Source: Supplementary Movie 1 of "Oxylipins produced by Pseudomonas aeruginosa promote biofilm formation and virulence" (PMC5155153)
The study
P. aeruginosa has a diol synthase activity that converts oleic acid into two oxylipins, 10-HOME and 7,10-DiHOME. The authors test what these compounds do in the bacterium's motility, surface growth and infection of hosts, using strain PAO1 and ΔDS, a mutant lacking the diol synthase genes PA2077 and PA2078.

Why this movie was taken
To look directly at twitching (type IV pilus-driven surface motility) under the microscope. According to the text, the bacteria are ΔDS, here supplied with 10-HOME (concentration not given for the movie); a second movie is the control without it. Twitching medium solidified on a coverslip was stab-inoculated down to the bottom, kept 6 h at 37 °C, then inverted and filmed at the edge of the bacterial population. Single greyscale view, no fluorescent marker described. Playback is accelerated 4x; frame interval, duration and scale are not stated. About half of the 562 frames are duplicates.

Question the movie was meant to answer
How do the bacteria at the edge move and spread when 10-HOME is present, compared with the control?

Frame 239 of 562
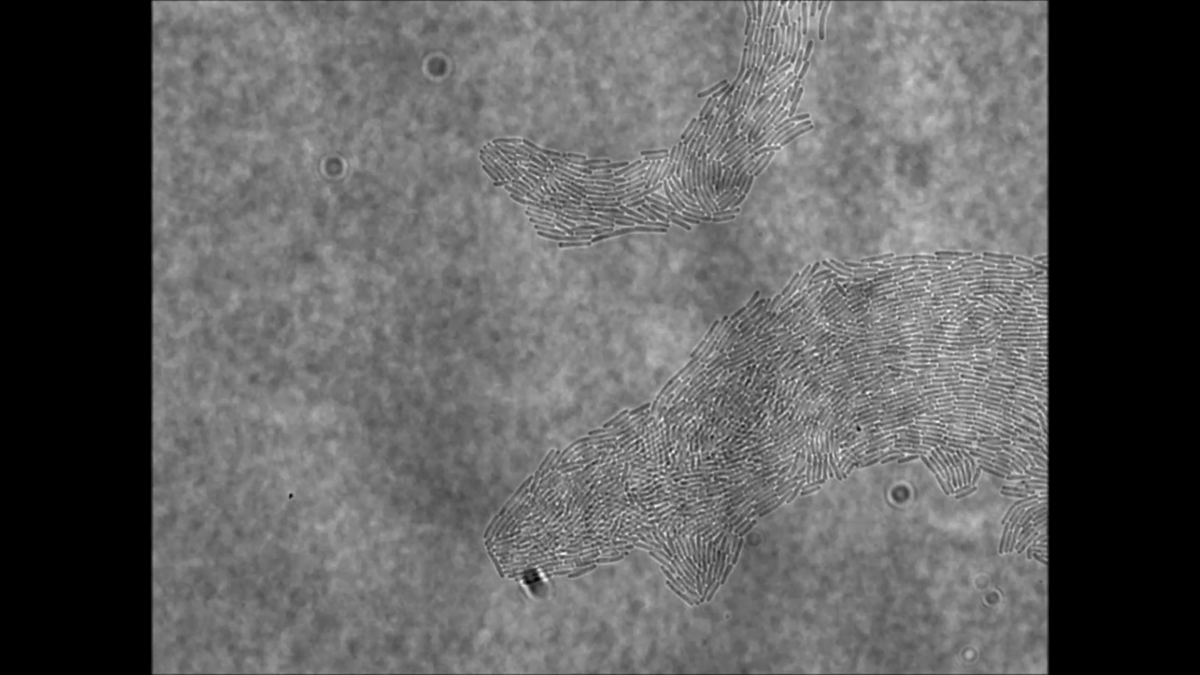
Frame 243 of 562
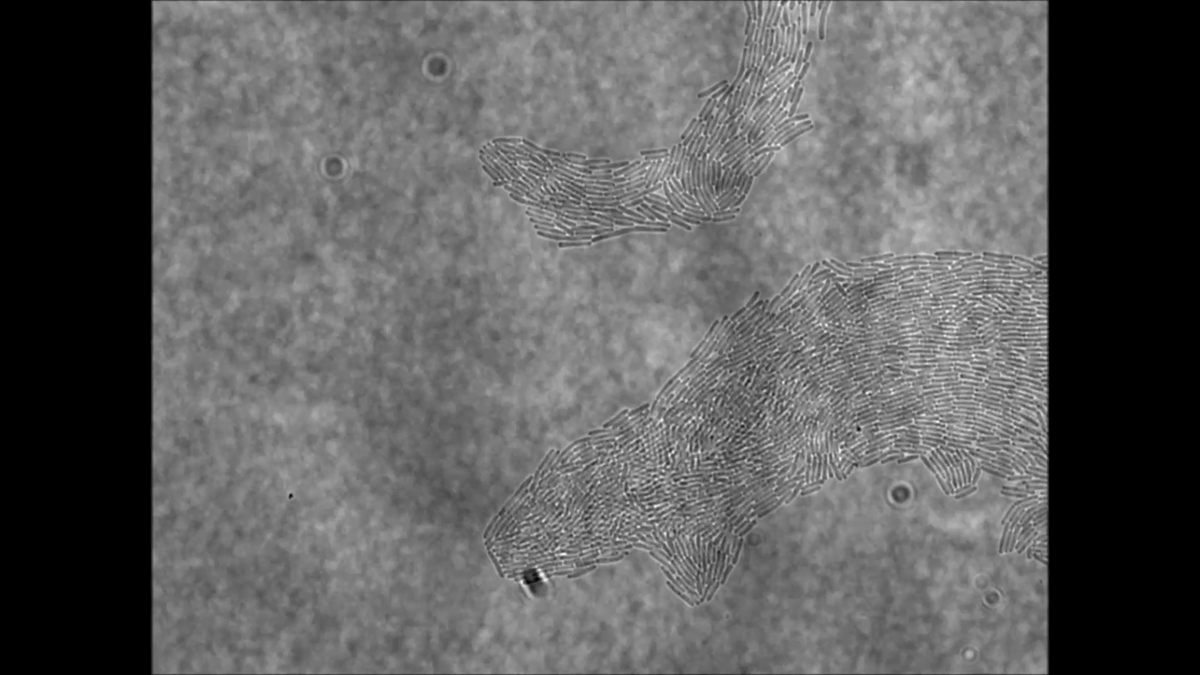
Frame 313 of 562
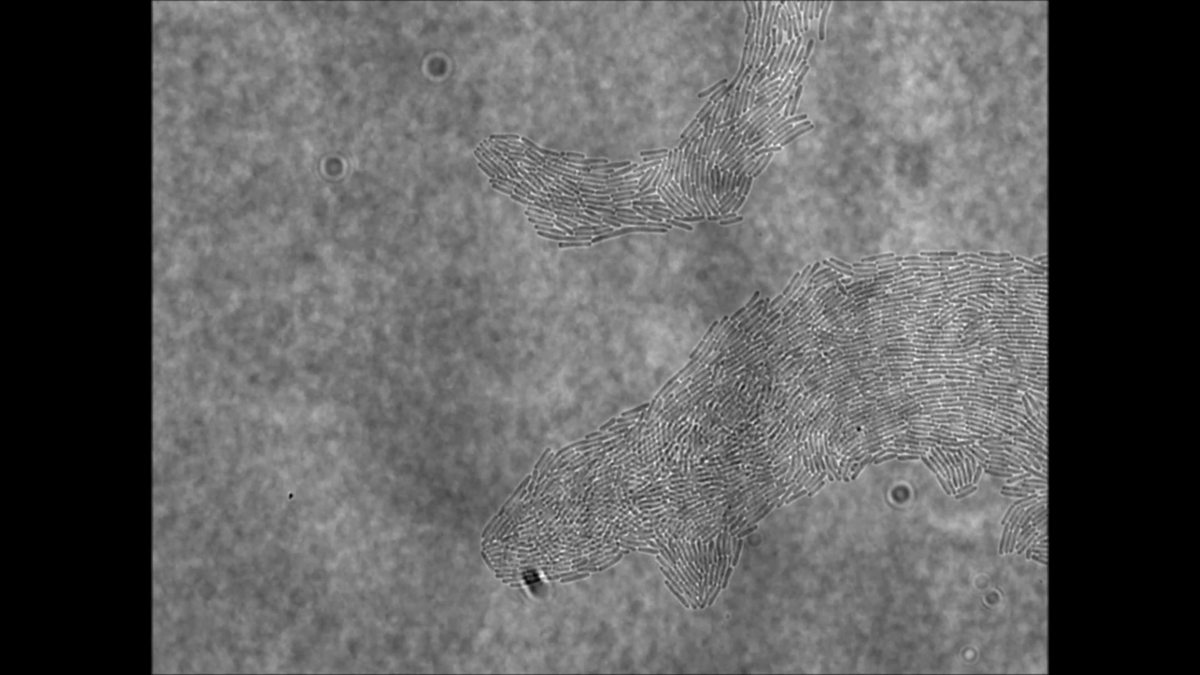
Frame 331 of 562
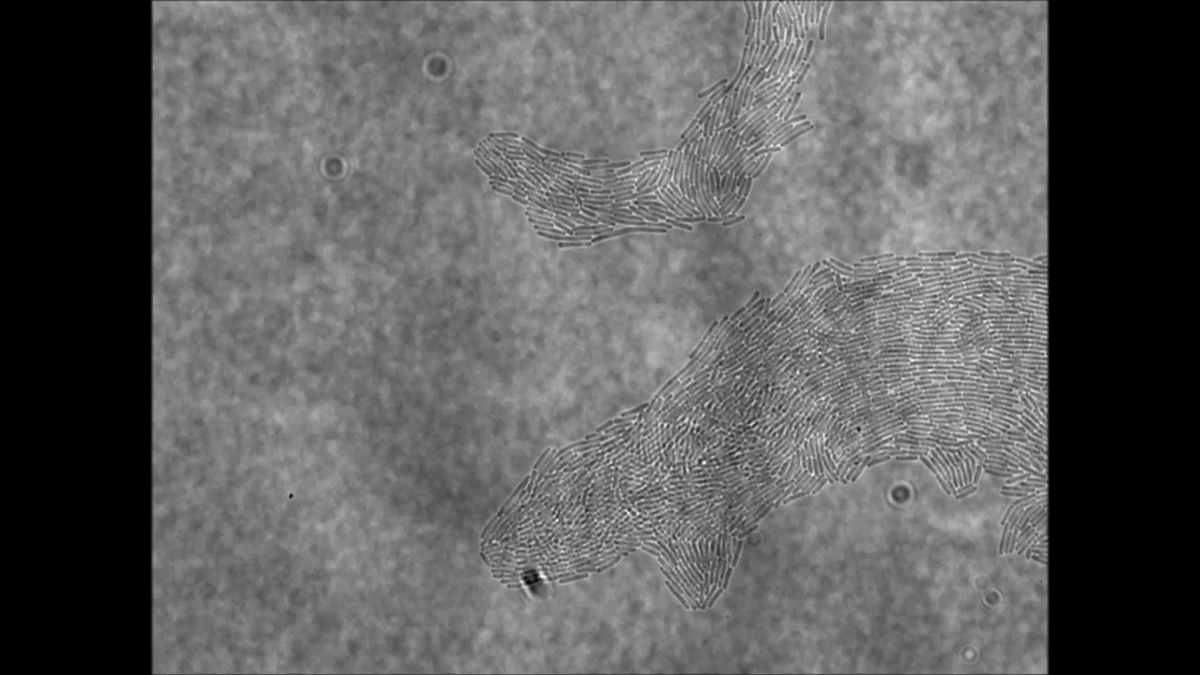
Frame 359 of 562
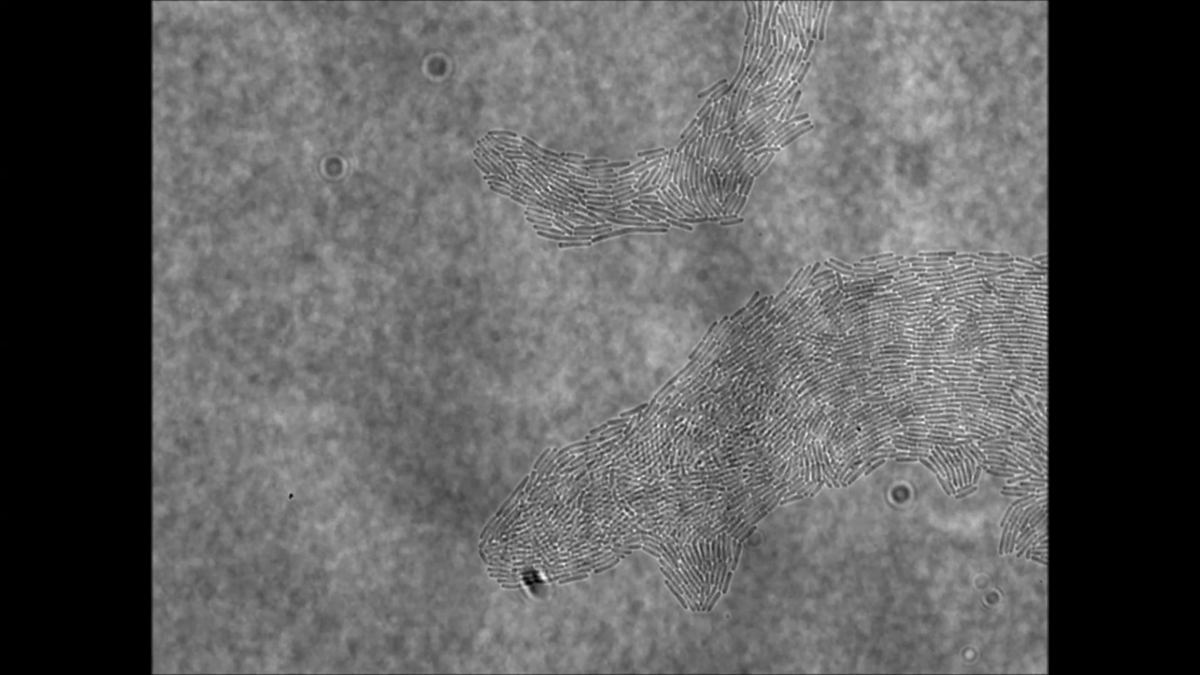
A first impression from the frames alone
A swirl appears, drifts with the stream, turns dotted and then dissolves into aligned rods. Seen: a rounded packing fault travels forward with its neighbours, becomes finely dotted around frame 359 while adjacent files stay sharp, and later reverts to full-length aligned rods. Established: in dense twitching P. aeruginosa layers, collisions of topological defects can tip cells upright and trap them as rosettes, especially in fast-moving mutants (Meacock et al., Nature Physics 2021). Inference: this may be a transient, reversible version that heals instead of trapping cells. If 10-HOME speeds twitching, it could also raise the rate of such events.

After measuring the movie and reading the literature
A passing dotted patch in a bacterial raft
A small group of misaligned bacteria inside a tightly packed, creeping raft drifts with its neighbours and briefly loses contrast so that it looks dotted, but contrast changes of that size are common in both the treated and untreated movies, and the images cannot show whether any cell stood up.

What this movie cannot show comes first: it is a single focal plane, so whether any bacterium tilted or overlapped another is untested, and the indirect tests for a tilting defect were negative.

Twitching Pseudomonas aeruginosa advance as rafts of aligned rods. The first reader saw a swirl drift forward, turn dotted and dissolve into aligned rods. One such event is present. A misaligned pocket, one to two cell lengths across, is visible from about frame 201-231 and is carried left with its neighbours at about 0.21 px per frame while a fixed mark stays still. At 331-363 its contrast is 15-20% below neighbouring windows. Followed along the measured flow, relative contrast goes 0.93, 0.80, 0.94; none of 86 other tracks nearby dips as deeply.

Other parts of the account do not hold. Alignment is low before, during and after (0.40, 0.47, 0.41, then 0.45 at 425-437), so the return to aligned rods is an impression of curved rods by eye. Row spacing does not recover with contrast. Dots are present in the core at 247-287, before the stated time. There is no excess rotation, and frame 405 falls in a loss of sharpness.

Nor is the event unusual on a wider view. Dips of about this size occur in 66 of 6,038 windows with 10-HOME and 112 of 12,402 without, matched by 72 and 105 rises. That scan could not include the patch's own time, and the control goes out of focus late, so it is a rough guide. It gives no sign that 10-HOME matters.

As to cause, winding is zero in 22 of 22 frames and flow shows no inflow or outflow around the dotted phase. Earlier expansion, at 231-261 and 291-321, could fit rods lying down but precedes the faint phase. Elsewhere in the raft, near (786,359), two rod sets cross as a lattice at 511-561, so overlap can make such textures. I give overlap or tilt together about 50%, and flat, tight packing at the resolution limit about 40%.

The source paper reports edge speed and branch shape only. The nearest paper opened, PMC11868832, finds standing cells and a multilayered edge in a P. aeruginosa pilU mutant. Only healing would be new, and one event cannot establish it. A confocal stack through such a patch would decide.

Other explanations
The 50% above is split between 1 and 2.
1. Overlap of flat rods in two layers, about 30%. For: lattice at (786,359); zero charge. Against: two crossing directions cannot be separated in this patch.
2. Tilted or standing rods, about 20%. For: dots, then short oblique rods; positive divergence at 231-261 and 291-321 could be rods lying down. Against: no convergence at the onset of the dotted phase and no expansion at its end.
3. Flat, misaligned, tightly packed rods near the resolution limit, with compression making them look dotted, about 40%. For: row period about 5 px, keyframe jump near 361, low order throughout, dips balanced by rises in both movies. Against: deepest dip of its neighbourhood, 0 of 86.
4. Fixed bump or uneven illumination, about 8%. For: static bright stripe at x about 950 beside it. Against: it drifts with the cells.
5. Global focus, about 2%. Against: sharpness flat over 330-399.
10-HOME raising the rate of such events: no support (1.1% vs 0.9% of windows, one movie per condition).

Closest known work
PMC11868832 (passages opened), nearest: P. aeruginosa pilU mutant cells stand upright on contact; 56+/-13% stand-up cells and a multilayered edge. Same: twitching P. aeruginosa at a colony edge. Differs: mutant; persistent edge state, not a drifting patch; there upright cells are identified, here they are not. What would be left as new is only the healing of such a patch, unproven here.
PMC11754464 (passages opened): Myxococcus layers; +1/2 defects draw cells in and promote new layers. Differs: species, and inflow and charge found there, neither found here.
PMC6180060 (passages opened): growing E. coli sheet buckling into the third dimension. Differs: growth driven.
Meacock et al., Nature Physics: not opened, not found by search, seen only as a reference; an unread lead and the nearest concept in the reader's account.
PMC10019763 (abstract only): crisscross bilayers of myoblasts.

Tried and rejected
Net defect charge: zero; charges in a check appear only in the blur at frame 409. The ring method was checked on a synthetic +1 only, not on a real defect. Rotation: none. Inflow or outflow at the dotted phase: none. Return of alignment: not found (0.40, 0.47, 0.41, 0.45). Middle-phase anisotropy is not unusual: 14 of 86 tracks are as low. Fine/coarse band ratio: 1.64 and 1.76 (frames 343, 355) vs median about 1.5, not an outlier. Rarity over the whole raft: rejected, dips common and balanced by rises. Detector rates 23 vs 5: rejected; first control mask too small. A first version of the raft-wide scan returned no output. Frame 405 as evidence of recovery: rejected.

